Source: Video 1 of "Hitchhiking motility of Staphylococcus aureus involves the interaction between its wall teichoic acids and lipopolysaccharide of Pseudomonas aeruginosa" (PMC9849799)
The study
The authors mix Staphylococcus aureus, which has no flagella or pili, with flagellated, motile Pseudomonas aeruginosa. They study how the two interact and where S. aureus goes, in culture, in the nematode Caenorhabditis elegans and in mice.

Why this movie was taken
It is part of the worm experiments. L4 worms (N2) were fed for 30 min on a mixture of both bacteria, then paralysed with levamisole on agarose pads. Bacteria in the digestive tract were imaged by confocal microscopy. Red: S. aureus SA113 expressing mCherry from a plasmid. Green: P. aeruginosa PAO1 stained with SYTO 9; the worm itself also gives green autofluorescence. Single panel, no labels, clock or scale bar. Images are stated to be 30 s apart for 5 min; the file has many more frames than that implies, so the time per movie frame is unsure.

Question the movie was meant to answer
How do the red and green bacteria behave relative to each other over time in the digestive tract, and does either change position?

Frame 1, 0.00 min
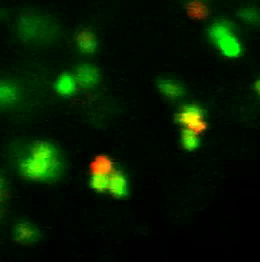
The digestive tract of a C. elegans larva holds two swallowed bacteria with very different means of travel. P. aeruginosa swims with a polar flagellum, whereas S. aureus lacks flagella and pili, so in fluid it normally moves only by Brownian motion, flow or being pushed or carried. In a feeding worm, pharyngeal pumping draws bacteria in, the grinder breaks many of them, and survivors pass into the intestinal lumen. Fluorescence alone does not show that bacteria in the gut are alive (PMC10935869). Levamisole, a nicotinic agonist, holds body muscle contracted, which should reduce transport driven by the worm, though residual flow or twitching remains possible. The experiment asks whether S. aureus changes position here, and whether it does so together with P. aeruginosa.

At the start, some S. aureus already lie against probable P. aeruginosa: one compact mCherry-positive body, a coccus or small cluster, abuts two SYTO 9-range bodies, and in another group the signals overlap. That overlap could mean tight contact, cells stacked in depth, or SYTO 9 passing into S. aureus. A weaker mCherry-range signal caps one of a loose chain of SYTO 9-range bodies. Another mCherry body sits apart, nearest to a bright elongated body that could be a rod or two adjoining cells. Several rounder, diffuse bodies may be autofluorescent gut granules or out-of-focus bacteria. Proximity alone does not show attachment; shared movement would be stronger evidence.

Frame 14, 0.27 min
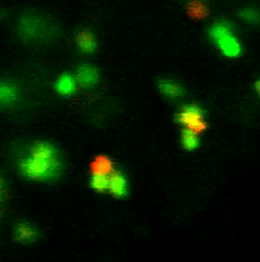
Neither species visibly changes position over this interval. The mCherry-positive S. aureus keeps its place against the two probable P. aeruginosa, the overlapping group keeps the same arrangement, and the separate S. aureus and its elongated neighbour stay where they were.

This stillness is weak evidence that the bacteria are attached or immobile. Even the ragged outlines of the cells repeat, whereas free micron-sized bacteria in fluid would be expected to jitter by Brownian motion within seconds. With images said to be 30 s apart, these frames are probably one exposure held on screen, so they may contain no elapsed biological time. Adhesion to each other, trapping in gut contents or the effect of levamisole therefore cannot yet be told apart. The useful test will be whether S. aureus and its neighbours shift together when a new exposure appears.

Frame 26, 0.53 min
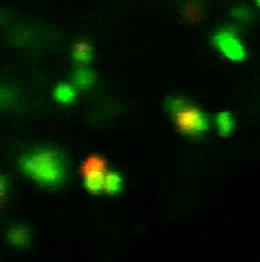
The cluster of one S. aureus and two probable P. aeruginosa now shifts as a unit: the mCherry-positive coccus moves about half a cell width and keeps its contact, while overlapping its nearest neighbour more. This is the first sign of shared movement, but gut motion could contribute. The S. aureus of the other group moves about as far and in a broadly similar direction, whereas several bodies without clear S. aureus shift other ways, so one rigid drift of the worm cannot explain everything.

The overlapping group is looser. The SYTO 9-range body below its S. aureus is gone, another lies separately to the side, and the upper neighbour now sits closer. The side body may be the displaced partner or a different cell entering focus. The S. aureus did not follow the lost partner, but its own small step could be shared flow or thermal motion. The lone S. aureus dims, probably leaving the focal plane.

Most steps are far smaller than free swimming, or even free diffusion, would give over 30 s, suggesting crowding, viscous contents or adhesion.

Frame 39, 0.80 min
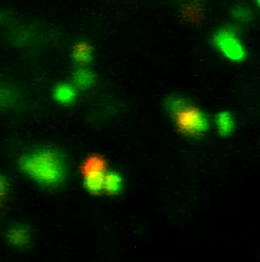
Neither species visibly moves over this interval. The S. aureus coccus keeps its contact with both neighbours, the looser group keeps its new spacing, and the dim lone S. aureus neither returns to focus nor disappears. Cell outlines again repeat almost exactly, so this is probably another held exposure, and the stillness says little about adhesion or paralysis. The shared shift seen earlier therefore remains a single step between two snapshots, with the path and speed unseen.

The two neighbours of the coccus are rounded, about its size, and carry an mCherry-range signal as well as SYTO 9-range signal. The elongated cell, equally bright with SYTO 9, shows almost no mCherry-range signal, so simple spill-over of SYTO 9 does not explain the mixture. The neighbours may be P. aeruginosa rods seen end-on with S. aureus above or below them, but they could also be S. aureus that took up SYTO 9, a dye that also stains this species (PMC7494787). Their identity matters, because movement together would show S. aureus travelling with P. aeruginosa only if at least one neighbour is P. aeruginosa.

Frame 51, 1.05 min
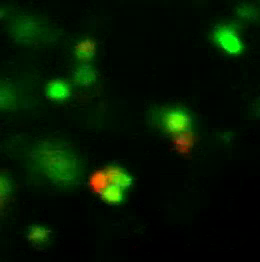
The S. aureus coccus and its two neighbours have turned and shifted together, the best evidence so far that they are physically joined. The mCherry-positive cell, formerly above its nearest neighbour, now lies beside it; all three have rotated by roughly 35–40°, and the group has moved nearly a cell width. A faint mixed-signal body also appears against the cluster, either a newly arrived cell or one tilted into focus.

Nearby bodies move in different directions and by different amounts, so whole-worm drift cannot explain this. P. aeruginosa flagella could provide the push, but thermal motion or local flow could turn a loose cluster this much in 30 s, so active transport is not shown.

In the other group, the strongest mCherry signal no longer overlaps the bright SYTO 9-range body and lies dimly beside it. If it is the same S. aureus, it has moved about one and a half cell widths, probably sliding or rolling around its partner while leaving focus, which suggests looser contact; cell exchange is possible. The lone S. aureus is no longer visible.

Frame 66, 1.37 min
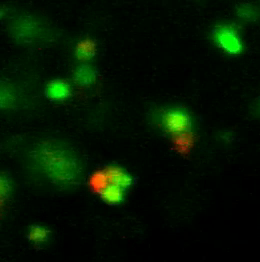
Neither species moves over this interval. The S. aureus coccus and the cells packed against it keep the orientation reached at the last step, and in the looser group the dim S. aureus still touches the edge of its SYTO 9-bright partner. Cell outlines repeat down to their ragged edges, so this is most likely another held exposure. It cannot show that the cluster has stopped or stuck to the gut wall. Turning and shifting so far appear only as steps between exposures, which fits sparse sampling rather than real stop-and-go motion.

The cluster's make-up is still unsettled. Its rounded, similar-sized members could be P. aeruginosa rods seen end-on. They could also be sister S. aureus cells, which commonly stay together after division, with SYTO 9 taken up and mCherry weakened, for example by plasmid loss. In that case, turning together would show cohesion among S. aureus, not carriage by P. aeruginosa.

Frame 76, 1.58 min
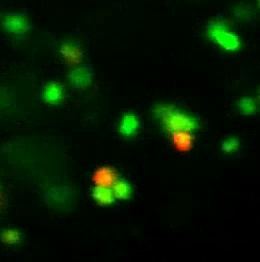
The cluster holding S. aureus stays together while it turns again, by about an eighth of a turn but back the opposite way. The mCherry-bright coccus sits above its neighbour once more, with a second SYTO 9-bright cell alongside. Repeated turning without separation strengthens the case for adhesion. The reversal and small net travel look more like thermal or fluid-driven rocking than steady flagellar propulsion. The mixed-signal body is no longer distinct; it may now overlap the coccus, which shows more SYTO 9-range signal.

In the other group, the dim S. aureus brightens almost in place, still touching its partner, so it had probably left focus rather than been exchanged. That makes this contact look more lasting than I suggested earlier.

Several SYTO 9-range bodies sharpen or appear, including one between the groups, while large diffuse bodies fade. This suggests a change in depth, though P. aeruginosa could have swum in. Single cells shift unequally, one by over a cell width, so local movement continues.

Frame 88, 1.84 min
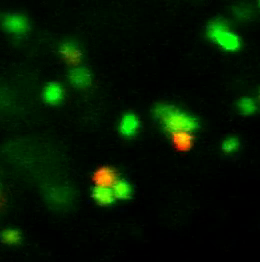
Neither species changes position over this interval. The mCherry-bright S. aureus stays packed against its two neighbours, and the other S. aureus stays against the edge of its SYTO 9-bright partner. The outlines repeat, so this is again most likely one held exposure. New arrangements have been noted at about 0.5, 1.05 and 1.6 min, which fits the stated 30 s sampling, so the time labels may be close to real time.

If so, the cluster's turning can be put in context. S. aureus cocci are about 1 µm wide, and a free cluster of three such cells in water should randomise its orientation within several seconds. Turns of about an eighth per 30 s are modest by comparison, hinting that viscous gut contents or a loose tether to mucus or the gut wall restrains it. With only two turns sampled, this is tentative. Thermal rocking of a restrained cluster would suffice, without flagellar thrust.

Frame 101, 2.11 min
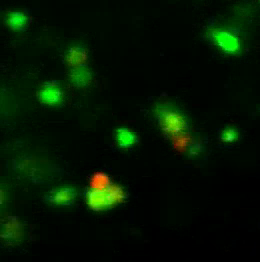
The cluster holding S. aureus has changed shape without coming apart, probably by rolling in depth. The mCherry-bright coccus shifts between a third and half of a cell width and keeps its contact. Its SYTO 9-bright neighbours now overlap, and a mixed-signal body shows again at their side. The coccus has also lost much of its SYTO 9-range overlap, which supports the earlier idea that this body lay over it, making it probably a fourth member. The reversed turning I described may therefore be partly three-dimensional rocking.

In the other group, S. aureus dims again almost in place while its partner shifts slightly away and a faint SYTO 9-range body appears on its far side, perhaps a displaced partner or an arrival from another depth.

A lone probable P. aeruginosa between the groups moves about four fifths of a cell width, more than the cluster, so local mobility persists. S. aureus remains associated with neighbours, but this step shows no sustained transport.

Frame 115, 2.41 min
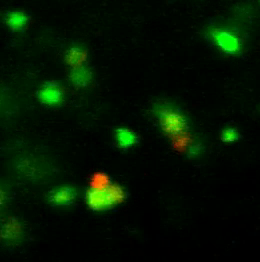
Neither species visibly moves over this interval. The mCherry-bright S. aureus keeps its contact with the SYTO 9-bright neighbours and the mixed-signal cell beside them, and the dimmer S. aureus stays wedged between its partner and the faint body beyond. The lone probable P. aeruginosa, which moved most at the last step, now holds even its notched outline. This is therefore most likely another held exposure, and it cannot show that the cluster has settled or that this cell has stopped.

Sparse sampling also limits what can be said about swimming. P. aeruginosa in liquid typically swims tens of micrometres per second, so a free swimmer would cross this field well within 30 s and appear in one exposure at most. The cells that can be followed are necessarily the slow ones, whether trapped, attached or non-motile. Their small steps do not rule out swimming P. aeruginosa elsewhere in the lumen, but they give no direct evidence of S. aureus being carried by one.

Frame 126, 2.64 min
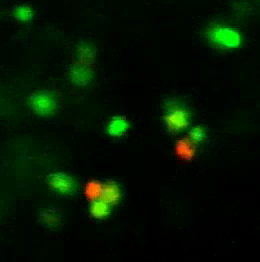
The cluster holding S. aureus survives another turn. Its mCherry-bright coccus swings around the mixed-signal cell while the SYTO 9-bright cell swings the same way, so the trio rotates by roughly 30° and shifts about a third of a cell width, still touching. It now opens into three separate round bodies, so the fourth member I thought probable is either hidden in depth or was never there. Cohesion through repeated rocking favours adhesion, though the rounded neighbours could still be SYTO 9-stained S. aureus.

The other group rearranges instead. Its S. aureus brightens, probably returning to focus, and a gap now separates it from its former partner, so I overrated that contact as lasting. It touches a small SYTO 9-bright body, either the faint neighbour displaced or the isolated cell that has vanished from nearby, possibly a P. aeruginosa changing contacts. Surrounding cells step less than a width in differing directions, fitting restrained thermal or fluid motion; directed carriage of S. aureus remains unshown.

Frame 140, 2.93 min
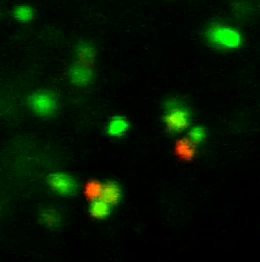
Neither species moves over this interval. The mCherry-bright S. aureus keeps its contact with the mixed-signal cell and the SYTO 9-bright cell, and the other S. aureus stays against the small SYTO 9-bright body, still separated by a gap from its former partner. Outlines repeat throughout, so this is most likely another held exposure. It cannot show that the new contact is stable or that the cluster has stopped rocking.

The two S. aureus have so far differed in how firmly they keep company: one has kept its cluster through every rearrangement, whereas the other has changed neighbours. The lasting cluster includes cells carrying both signals, so sister-cell cohesion remains as plausible as binding to P. aeruginosa. The former partner of the second S. aureus also carries some mCherry-range signal, so a mixed signal alone does not predict lasting contact. Whether the small body moves with this S. aureus at the next exposure will be a better test.

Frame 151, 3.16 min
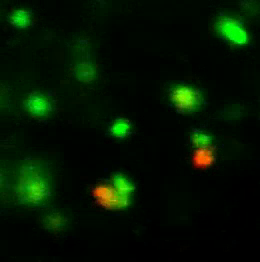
The second S. aureus now moves together with its small SYTO 9-bright neighbour, passing the test I set, though only once. The pair turns by roughly an eighth of a turn and stays in contact. Its mCherry-bright coccus swings about one and a quarter cell widths, close to its largest earlier step, while the neighbour moves only about a third as far. The former partner shifts about one and a half widths the opposite way, widening the gap, so drift of the whole gut cannot explain this. Adhesion is more plausible, but a rotating doublet fits thermal or fluid motion as well as flagellar pushing, and the neighbour may not be P. aeruginosa.

The first cluster also stays together and turns by perhaps 60°, its largest turn so far; the coccus overlaps mixed-signal material and SYTO 9-bright cells lie on its other side. Over all exposures so far, its coccus has stayed on one side of its neighbours, within about a quarter-turn sector. A freely tumbling cluster should have visited every orientation, so this supports restraint by viscous gut contents or a tether.

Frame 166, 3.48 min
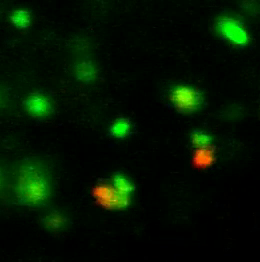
Neither species moves over this interval. The mCherry-bright S. aureus of the first cluster keeps its contact with the mixed-signal material and the SYTO 9-bright cells, and the second S. aureus stays against its small SYTO 9-bright neighbour. Even the ragged edges repeat unchanged, so this is most likely another held exposure, and it says nothing about whether either group has settled.

Ragged edges also border the second S. aureus and have marked the first cluster in other exposures, so they give no special evidence that the cluster was turning fast during this scan; cells overlapping in depth could look the same. Small movements can still matter if the two signals were collected one after the other, because some mixed signal could then come from cells shifting between the two readings. Mixed signal here is therefore weak evidence that S. aureus took up SYTO 9, and the identity of the neighbours stays open.

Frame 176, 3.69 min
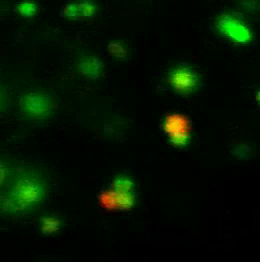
The second S. aureus and a small SYTO 9-bright neighbour have apparently travelled together, the largest step so far. The pair's centre moves nearly two cell widths and its order reverses, so the mCherry-bright coccus, about two and a half widths from its former place, now lies on the opposite side, still touching. If this is the same neighbour, contact has lasted through both a turn and a translation, which strengthens the case for adhesion; since the neighbour also moved over a width, it is not a fixed anchor. The coccus carries more SYTO 9-range signal, from overlap in depth or dye uptake. Free diffusion over 30 s could carry such a pair several micrometres, so flagellar transport is not required.

The first cluster again resolves into three touching round bodies, shifting only slightly. The former partner moves about one width in another direction, while the elongated cell barely shifts, so local mobility is uneven. The isolated SYTO 9-bright cell is lost, and a probable doublet and a dim mixed-signal body appear, through focus change or arrival.

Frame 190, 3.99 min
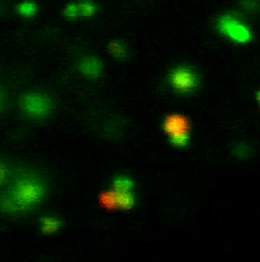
Neither species moves over this interval. The second S. aureus stays against its small SYTO 9-bright neighbour, and the first cluster keeps its three touching cells. The outlines repeat throughout, so this is most likely another held exposure, and it cannot show that the pair has stopped travelling or that its contact is stable.

The shared displacement of the pair rests on one match. The neighbour was followed across an unseen gap of about 30 s by its size and contact alone, so the reversed order could also mean that S. aureus left one cell and met another. If the same pair did travel, one step cannot separate pushing from diffusion. Continued travel in one direction over several exposures would favour flagellar propulsion or flow, with flow also carrying nearby unattached cells, whereas thermal motion would give steps with no lasting direction.

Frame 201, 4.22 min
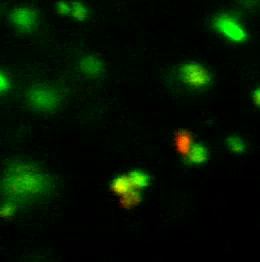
The second S. aureus and its SYTO 9-bright neighbour shift again as a touching pair, but largely back the way they came. The centre moves about one and a quarter cell widths and reverses much of the last step, and the pair turns roughly 35°, consistent with cohesion if this is the same neighbour. A reversal is not the continued travel expected of steady propulsion or flow, and fits thermal motion or back-and-forth fluid movement. The coccus has lost most of its SYTO 9-range overlap, so that signal probably came from a cell lying over it, and the dye uptake I offered now looks less likely.

Part of the pair's movement may not be its own. The first cluster and the pair's former partner both shift by a little under a cell width, sharing one component of the pair's motion though not its full direction, while the elongated cell and a nearby doublet move slightly the opposite way. Local flow or gut deformation could therefore contribute, with thermal turning added.

The first cluster remains three touching bodies but has turned, and its bright mCherry signal is now split between a SYTO 9-bright cell and a dim one. S. aureus probably overlaps a neighbour or has tilted from focus, so I cannot identify each member securely.

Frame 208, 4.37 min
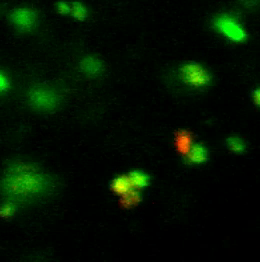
Neither species moves over this interval. The second S. aureus keeps its contact with the SYTO 9-bright neighbour, the first cluster keeps its three touching bodies and split mCherry signal, and the cells around them hold their places. Outlines repeat throughout, so this is most likely another held exposure. It cannot show whether the drift shared by the pair and the cluster has stopped or continues.

The second S. aureus is now clearly longer than wide, with almost pure mCherry signal. It may be a dividing coccus or two cocci still joined after division, although movement during the scan could also stretch a single cell. Its neighbour is rounded, about as wide as a coccus, and shows only weak mCherry-range signal, so it fits a P. aeruginosa rod seen partly end-on better than the strongly mixed cells of the first cluster do. If so, this pair is the better candidate for contact between the two species, but the rod shape is not resolved.

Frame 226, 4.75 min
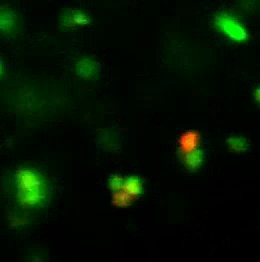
The second S. aureus and its SYTO 9-bright neighbour turn back by about 35° while touching, undoing their last turn, and their centre barely moves. The pair has therefore neither kept travelling nor kept turning one way, which weakens the case for sustained propulsion or steady flow. Thermal rocking of a joined pair is enough. Its mCherry-bright coccus is now rounder, so the earlier elongation may have been tilt or scan distortion, and division is less supported.

The first cluster moves less than half a cell width and stays three touching bodies. Its strong mCherry signal no longer marks one clear coccus, so S. aureus has probably tilted or lost focus; which member is which remains unclear.

The pair's former partner disappears, leaving at most faint haze, while a diffuse body resolves into a rod or two adjoining cells. That body is therefore more likely out-of-focus bacteria than the gut granule I allowed for earlier. The elongated cell stays sharp and in place, so a simple focus shift does not explain everything; local movement in depth probably contributes.

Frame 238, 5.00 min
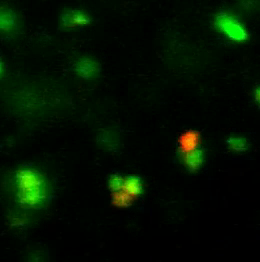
Neither species moves over this interval. The second S. aureus stays against its SYTO 9-bright neighbour, and the first cluster keeps its three touching bodies. Outlines repeat, so this is most likely another held exposure and cannot show that either group has settled.

The movie holds ten distinct exposures, about 4.5 min of sampling at the stated interval. Over that time S. aureus does change position, and almost always in company. One cluster has stayed together through repeated turning, while the second S. aureus changed neighbours and then apparently moved out, back and around with a new one. This supports cohesion, probably including contact with P. aeruginosa, but the partners' identity is unresolved.

The movie lacks an internal control for carriage: the only mCherry-bright S. aureus seen apart left view early, so the movement of attached and unattached S. aureus cannot be compared. Bodies without evident S. aureus also shifted by similar steps, so thermal motion or local flow could explain the movement, and flagellar transport remains possible but unshown.

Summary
In the worm's gut, flagellated P. aeruginosa can swim, whereas S. aureus lacks flagella and pili and must diffuse, flow or be carried. Levamisole should suppress body movement without excluding residual gut motion. At 0.00 min, S. aureus already touches SYTO 9-bright, probable P. aeruginosa in two clear groups. The first cluster shifts or turns at every new exposure, most strongly by about 40° at 1.05 min, back at 1.58 min, and perhaps 60° at 3.16 min, apparently without separating. The second S. aureus is less faithful: by 2.64 min a gap separates it from its first partner and it touches a smaller cell. It apparently turns with this cell at 3.16 min, moves nearly two cell widths with it at 3.69 min, comes much of the way back at 4.22 min, then turns almost in place at 4.75 min. The cluster and the second S. aureus end only a little over one cell width from where they began, so local turning and back-and-forth steps exceed lasting travel. The movie holds ten distinct exposures; the still intervals between them say nothing about the bacteria.

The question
The movie answers this partly. S. aureus changes position, usually in contact with SYTO 9-bright cells: the cluster turns between 0.00 and 1.37 min and remains grouped through 5.00 min, while the second S. aureus has a new neighbour by 2.64 min and apparently moves with it from 3.16 to 5.00 min. Probable P. aeruginosa also shift, some without clear S. aureus and by similar amounts. This supports association and shared movement, but not P. aeruginosa-driven transport: the pair reverses both its travel and its turn, partners must be matched across 30 s gaps, their species is uncertain, no swimming is resolved, and no separate mCherry-bright S. aureus stays visible for comparison. In the companion movie under the same caption, an S. aureus body swings and then is lost from a cluster, and a similar body appears nearby, with no separate SYTO 9-bright cell resolved beside it. Visible contact with P. aeruginosa may therefore not be needed for movement. Diffusion or flow could suffice.

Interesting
First, the lasting cluster turns less freely than it should. While its coccus could be identified, through about 3.7 min, it stayed on one side of its neighbours within roughly 100°, whereas a free cluster of this size in water should visit every orientation in 30 s. Viscous contents or a loose tether to mucus or gut wall could restrain it. I am moderately sure of the restraint, not its cause. Fast imaging of wild-type, flagellum-less and adhesion-deficient P. aeruginosa, with inert beads, could separate tethering, swimming and flow.

Second, the lasting cluster includes rounded cells with both signals, and its strong mCherry signal is less distinct by 5.00 min. An equally SYTO 9-bright elongated cell has almost no mCherry-range signal, so dye spill-over is not the cause. These may be sister S. aureus with dye uptake, or overlapping species. My confidence in either is low; chromosomal reporters in both species and fast z-stacks would test it.

Third, S. aureus can apparently exchange partners, suggesting reversible binding. My confidence is low to moderate. Continuous tracking with S. aureus-only controls could measure contact lifetimes.

